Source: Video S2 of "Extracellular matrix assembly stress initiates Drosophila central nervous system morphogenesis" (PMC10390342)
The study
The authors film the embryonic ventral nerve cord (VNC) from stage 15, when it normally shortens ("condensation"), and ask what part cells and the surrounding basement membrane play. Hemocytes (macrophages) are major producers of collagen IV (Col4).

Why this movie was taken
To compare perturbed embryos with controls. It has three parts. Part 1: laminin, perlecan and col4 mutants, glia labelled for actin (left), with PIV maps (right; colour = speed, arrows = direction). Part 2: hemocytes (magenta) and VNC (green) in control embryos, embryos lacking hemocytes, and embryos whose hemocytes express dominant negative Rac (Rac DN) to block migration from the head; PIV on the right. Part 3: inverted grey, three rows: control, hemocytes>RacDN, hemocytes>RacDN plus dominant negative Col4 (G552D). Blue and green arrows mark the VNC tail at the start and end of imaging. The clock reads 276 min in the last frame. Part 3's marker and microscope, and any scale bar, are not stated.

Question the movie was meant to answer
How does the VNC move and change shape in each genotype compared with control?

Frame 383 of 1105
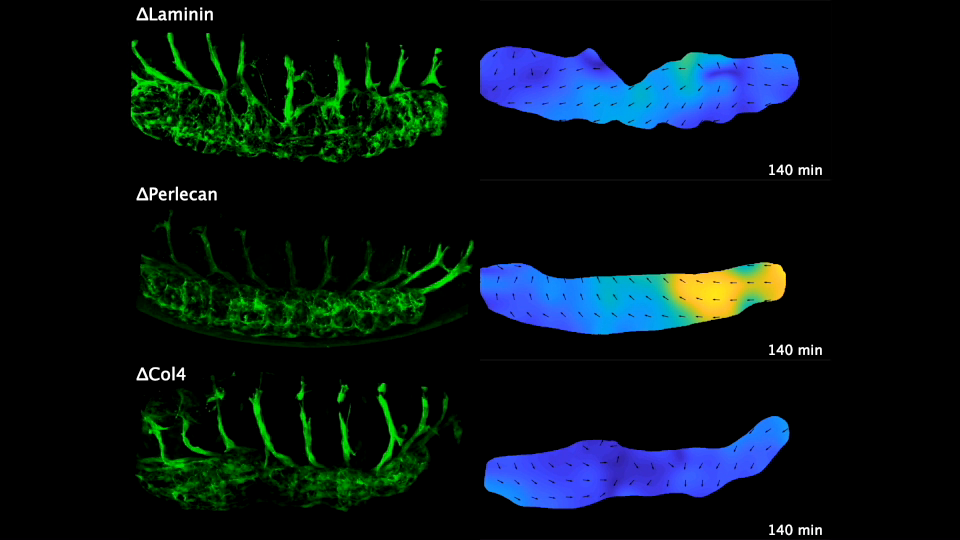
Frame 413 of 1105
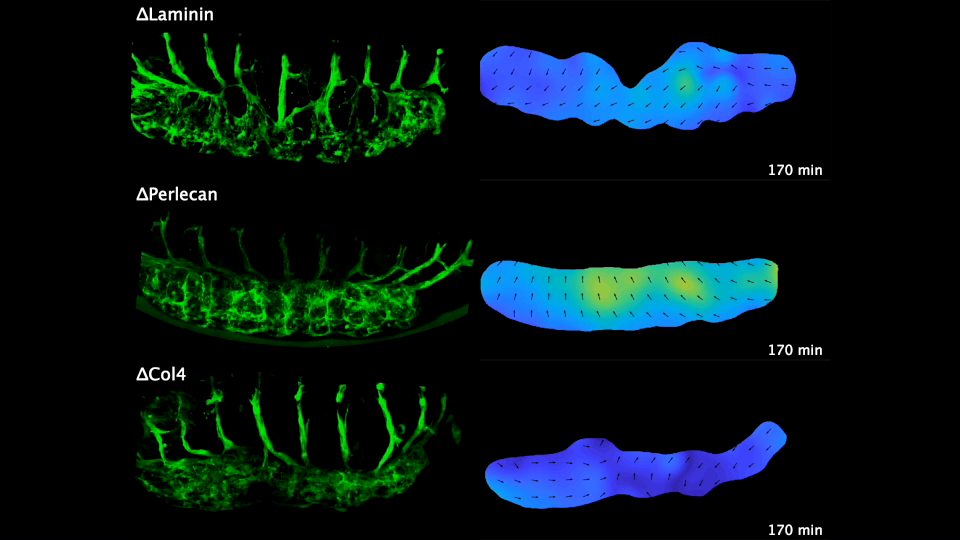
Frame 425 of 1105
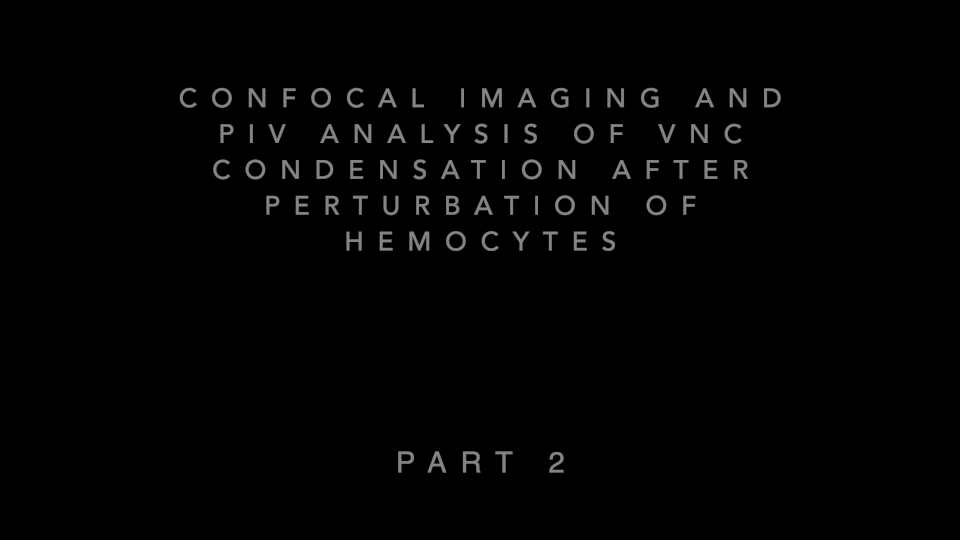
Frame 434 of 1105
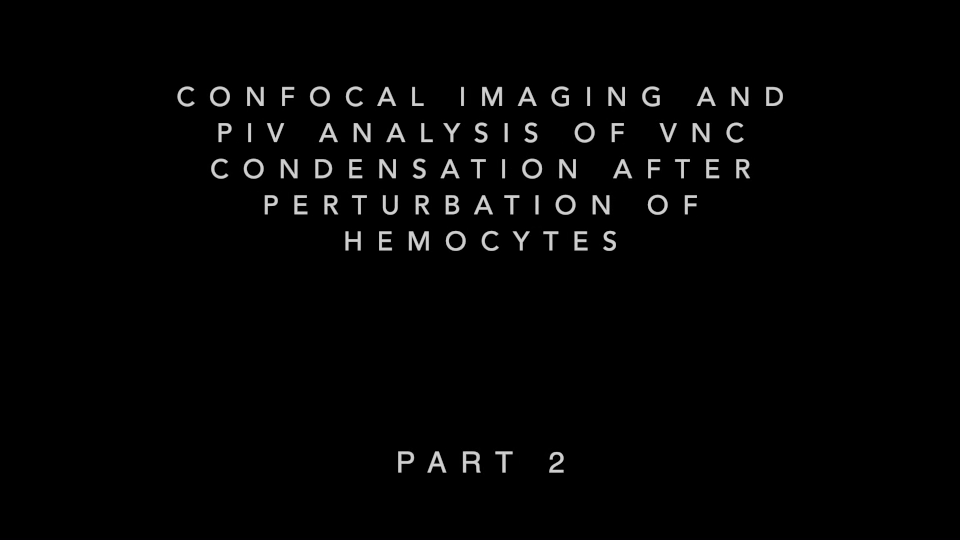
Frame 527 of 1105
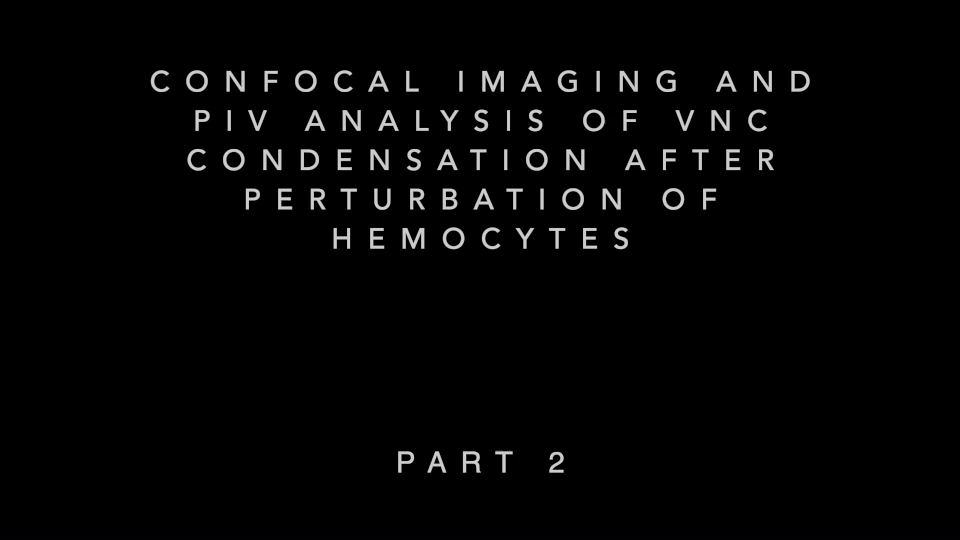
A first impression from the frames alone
Perturbed cords fail at a similar place, near the middle of the visible cord. Seen: the laminin cord notches, the col4 cord thins transiently to a faint neck at about 150 min, the Part 2 Rac DN cord bends and shows a dark cleft, and the Part 3 Rac DN cord opens a V. By eye each site lies a little under or near half of the visible cord length. The notes explain each one separately (local anchoring, focus, hemocyte boundary, gut pressure). Inference: a shared weak point is possible, such as a segment-identity boundary, a stress maximum between two converging ends, or a spot pressed by a midgut constriction. In that case the hemocyte edge would not by itself set the site of the Part 2 bend. Cropped fields and one embryo per genotype make this tentative.

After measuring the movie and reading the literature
Damaged nerve cords give way near mid-length
In three of four fly embryos with disturbed matrix or blocked blood cells, the nerve cord deforms at the named place just head-side of its visible middle, while the sign named in the fourth is an image gap; the movie cannot show that they share a weak point.

The tests that would decide this claim cannot be run here: a segment marker, several embryos per genotype, and a labelled or blocked midgut. What follows is limited to four embryos.

Three of the four named deformations are real. The laminin-mutant cord develops a deep dorsal notch at 0.43-0.47 of visible cord length, thickness near 40 px against a median near 60, at the root of the fifth visible nerve from the tail. It also opens holes elsewhere, as fits a cord the authors say falls apart by clumping.

The Col4 neck should be struck out. It appears in one step, lasts two time points and refills; it is a sharp dorsal bite of missing signal, from lost focus or a tight mask. A different, persistent ventral hollow lies at about 0.43 by eye.

In Part 2 Rac DN the cleft is a gap between neuromere stripes already present at the start; it stays near x=304 and deepens, although it becomes the darkest column only after frame 581. Hemocytes start anterior to it and reach it about frame 631-641. So in this one embryo the hemocyte edge probably did not choose the site. Gut lobes meet above it and one later sinks onto the cord, but the gap darkened before that. Being straight, stationary and near the centre of a tiled field, it may be partly a seam. In Part 3 the V is broad, centred near 0.46 by eye, and filled by a pale bulge that I infer is gut.

So all four read 0.43-0.47 only if the Col4 hollow replaces the neck, with three of four judged by eye in cropped fields. Against a shared place: the faces differ, two cords have several defects, and the thinnest point of the outline agrees in only one of three. Five of five other rows show no break, yet curvature alone makes control outlines most concave near mid-length. Tail counts of about five, five and six segments carry an error of about one.

The source paper already reports mid-embryo severing and gut herniation in Rac DN, laminin disintegration and Col4 deformation (Fig. 2; Fig. S3). It does not compare sites in anything I read. The other two movies lack these genotypes, and five searches found no mapped break segment. Cause is untested. I favour separate failures near a generically loaded middle (75%) and give a shared weak segment 5%.

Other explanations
1) Shared segmental weak point: 5%. For: u 0.43-0.47 and about 5-6 segments from tail in 3 countable embryos. Against: different faces, several sites in laminin and Col4, outline minimum agrees in only 1 of 3, one named site is an artefact, no segment marker.
2) Gut pressure sets the site in the 2 Rac DN embryos: about 60% for those rows. For: lobes over the site, pale bulge filling the V, authors' legend. Against: the Part 2 gap pre-exists and deepens before the lobe sinks; gut identity of the Part 3 bulge is inferred.
3) Hemocyte edge sets the Part 2 bend: about 15%. Against: the gap is present and darkening while the edge is still 10-19 px anterior (frames 601-621). For: final positions coincide, and the authors' G552D partial rescue points to uneven Col4.
4) Tile seam adds to the Part 2 cleft: about 20% as contributor. For: straight, vertical, stationary (x 303-306 over most y), Methods state 8 x 2 tilescans. Against: position fits neuromere spacing (minima 278, 304, 334), it deepens, tissue bends there, other assumed seam columns show no matching line.
5) Focus or mask loss: near certain for the Col4 150-min neck only; which of the two is not known.

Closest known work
PMC10390342 (source, opened at passages): nearest. Same embryos; reports Rac DN mid-embryo severing, gut herniation, laminin disintegration, Col4 deformation. Left as new: only the cross-genotype comparison of position, which the movie cannot establish, and the small detail that the Part 2 gap precedes hemocyte arrival (1 embryo).
PMC5714436 (opened at passages): failed hemocyte delivery leaves basement-membrane holes and morphogenetic defects; no break site in the passages read.
PMC9905486 (opened at passages): puc/JNK disruption reduces condensation; condensation bidirectional, segmental nodes; no mid-cord break in the passages read.
Five searches returned no paper mapping a common failure segment; closed papers were not reachable.

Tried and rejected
PIV-outline thickness as a common failure metric: finds the laminin notch, picks other places in Col4 and Rac DN. Automatic tracing of the Part 3 V failed in late frames. Column-step seam test was dominated by nerves; its first run crashed. A 44-px seam grid (panel width divided by 8, my assumption) fitted x=306 but not other dark lines. Segment names (A1, A2...) dropped for lack of a marker. Tests the claim needs and that could not be run: segment marker, several embryos per genotype, labelled midgut or blocked gut constrictions, uncropped fields.

